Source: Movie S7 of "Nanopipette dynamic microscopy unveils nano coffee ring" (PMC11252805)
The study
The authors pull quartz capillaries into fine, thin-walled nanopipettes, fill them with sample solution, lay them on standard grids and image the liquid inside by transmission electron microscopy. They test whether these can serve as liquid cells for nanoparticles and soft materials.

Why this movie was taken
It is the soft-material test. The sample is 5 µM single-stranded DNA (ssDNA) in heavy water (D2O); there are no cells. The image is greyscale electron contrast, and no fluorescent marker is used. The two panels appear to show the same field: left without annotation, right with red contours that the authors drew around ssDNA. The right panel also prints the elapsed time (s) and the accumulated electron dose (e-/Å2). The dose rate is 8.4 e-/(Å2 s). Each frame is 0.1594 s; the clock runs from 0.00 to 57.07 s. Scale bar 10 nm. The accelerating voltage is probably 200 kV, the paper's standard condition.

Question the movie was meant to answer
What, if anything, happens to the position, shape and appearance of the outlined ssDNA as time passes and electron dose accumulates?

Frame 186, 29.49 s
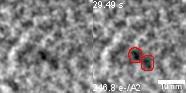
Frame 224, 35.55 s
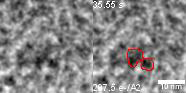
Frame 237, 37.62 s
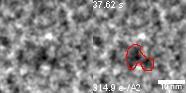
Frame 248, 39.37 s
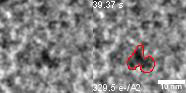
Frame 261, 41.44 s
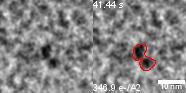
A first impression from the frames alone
Upper DNA body swings about the lower one at nearly constant distance. Frames show: while the lower body holds its place, the line joining the two centres turns from clearly diagonal (about 60 degrees from vertical near 29.5 s) through about 30 degrees at 45-47 s to near vertical at 52-55 s, then past vertical at 57 s. There are reversals near 35-40 s and 44 s. By eye, centre spacing stays about 5-6.5 nm throughout. Established knowledge: a tethered body can explore an arc whose radius its linker limits. Inference: the notes treat these moves as hops between wall sites, but a roughly fixed radius with a changing angle would suit a linker too thin to see, with the lower body as pivot. Two unrelated strands would have no obvious reason to keep their spacing. The spacing could also be set by a defocus ring around the dark body, or by how the authors chose contours.

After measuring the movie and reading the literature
DNA lobe turns around neighbour, but spacing grows
In the one DNA object filmed, the upper of two dark lobes moves from beside to above a stationary lower lobe, but the apparent spacing grows from about 4 to 5.7 nm, so the movie does not show a fixed-length swing.

Stated first: this is one object in the only DNA movie of the paper. There is no DNA-free control, no second strand length and no defocus value, so the cause of the motion cannot be tested.

The movie follows a faint dark object that the authors take to be one ssDNA molecule. The claim is that its upper lobe swings round the lower at a fixed distance, like a body on an invisible tether.

The turn is real in that object. Tracked without the red contours, the lower lobe stays put while the upper moves 5-6 nm, from left of it to above it. The joining line turns from about 55 to about -8 degrees, with reversals. Drift is only one to two pixels. None of 29 background spot pairs shows so wide and ordered a turn.

The fixed distance is not supported. Spacing is about 3.8 nm near 39-41 s and 5.7 nm after 51 s; three ways of locating the lobes agree. I placed artificial pairs with a rigid 4.9 nm spacing in the movie's own background and turned them through the same angles: 0 of 225 showed as large a rise, whereas pairs given the measured distances did. Those runs overlap, so the count overstates independence. In favour of the claim, spacing is near constant from frame 281 on, while the line still turns about 40 degrees. A slack or tilted linker therefore remains open.

Two of my own arguments did not survive this calibration. A circle fitted to the path misses the lower lobe, but so does it for about half the rigid pairs. A dark bridge links the lobes, but blur alone often gives nearly as dark a bridge. Running averaging, persistent speckle and a weak preferred spacing near 5.2 nm also limit what the distances mean.

Seen: darkness passes from a left position through an intermediate one to the top, and a third body reappears at the left in the last 3 s. Inferred: one flexible, partly adsorbed strand changing shape; fragments or separate strands hopping between wall sites come next.

The source already calls this conformational dynamics and possible degradation, warns of speckle, and invokes surface hops. It plots area, not distance or angle. Its graphene-cell ssDNA image is two-lobed too. The nearest other paper opened images ssDNA clusters and rotating thiol-DNA rings in liquid. What is left as new is one measured turn, an ordinary detail of a known behaviour.

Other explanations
(1) Rigid, in-plane, fixed-length arm pivoting on the lower body: about 3%. Against: 0 of 225 rigid injections give the measured rise; radial and tangential steps are alike (rms 0.48 and 0.57 nm). For: late distance CV 6%; only 1.6% of arbitrary grid pivots give as small a late spread (24% over the whole span).
(2) Slack linker limiting only maximum reach, or a fixed arm tilted out of plane: about 12%. Fits late frames and allows the shorter earlier spacings; 1 object cannot test it.
(3) Separate strands or fragments hopping among sites, or beam damage: about 22%. For: A fades while C darkens, third body near A, lobes separating late, the authors' own remark on degradation. Against: part of the move is gradual, though the 0.8 s averaging makes this weak.
(4) Speckle and imaging transfer as sole cause: about 8%; likely a contributor to the spacing. For: background autocorrelation has a trough at 3.3 nm and weak secondary maximum at 5.2 nm (0.03; 0.06 in the static part); speckle alone shifts the mean of a true 4.9 nm pair over 4.3-5.7 nm. Against: contrast and ordered turn, 0 of 29 background pairs. Remaining about 5%: other.
Measurements that do not discriminate: fitted-circle centre 4.2-4.7 px off the lower body is withdrawn as evidence, since 64 of 109 and 58 of 116 rigid pairs were off by as much. Background pairs never had so small an SD (0 of 16 wide-angle pairs), seemingly for the tether, but those pairs lose identity (jumps 0.52 vs 0.16).

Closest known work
Nearest opened: PMC11252805 (source): same movie, reported as conformational dynamics, hops and degradation, area only. PMC10154300 (opened, passages): liquid-phase TEM of ssDNA at 5 uM; ssDNA curls into clusters about 1.4 nm wide with string-like structure, thiol-DNA rings rotate continuously, mean distance between macromolecules 5.4 nm; same material and method, but 60 e-/A2/s, PBS, no two-lobe turn in the passages read. PMC4820932 (opened, passages): two gold particles on 84-bp dsDNA, distance 25.5 +/- 4.9 nm by cryo-EM; a true linker-limited pair, but labelled dsDNA snapshots. Search only, not opened: PMC8023318 (liquid-cell motion artefacts), PMC6368621 (ssDNA on gold). Ref. 31 (ssDNA in graphene cells) not opened beyond its panel. Left as new: only the measured turn of about 60 deg with a 1.9 nm spacing rise in one object.

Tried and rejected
Withdrawn after calibration: the fitted-circle centre as evidence against a pivot, and the dark bridge as more than weak evidence for a chain. First injection test used blobs too faint and a tracker that lost them in several sites, with some spurious rises of 2-3 nm; replaced by a check, whose tracker searches near the known positions and so is easier than the real tracking. Parsing the red contours failed, so they were not used. Background nearest-neighbour spacing depends on filter width. Stage drift rejected as cause of the turn, but upper and lower share jitter (y-step correlation 0.58-0.64).

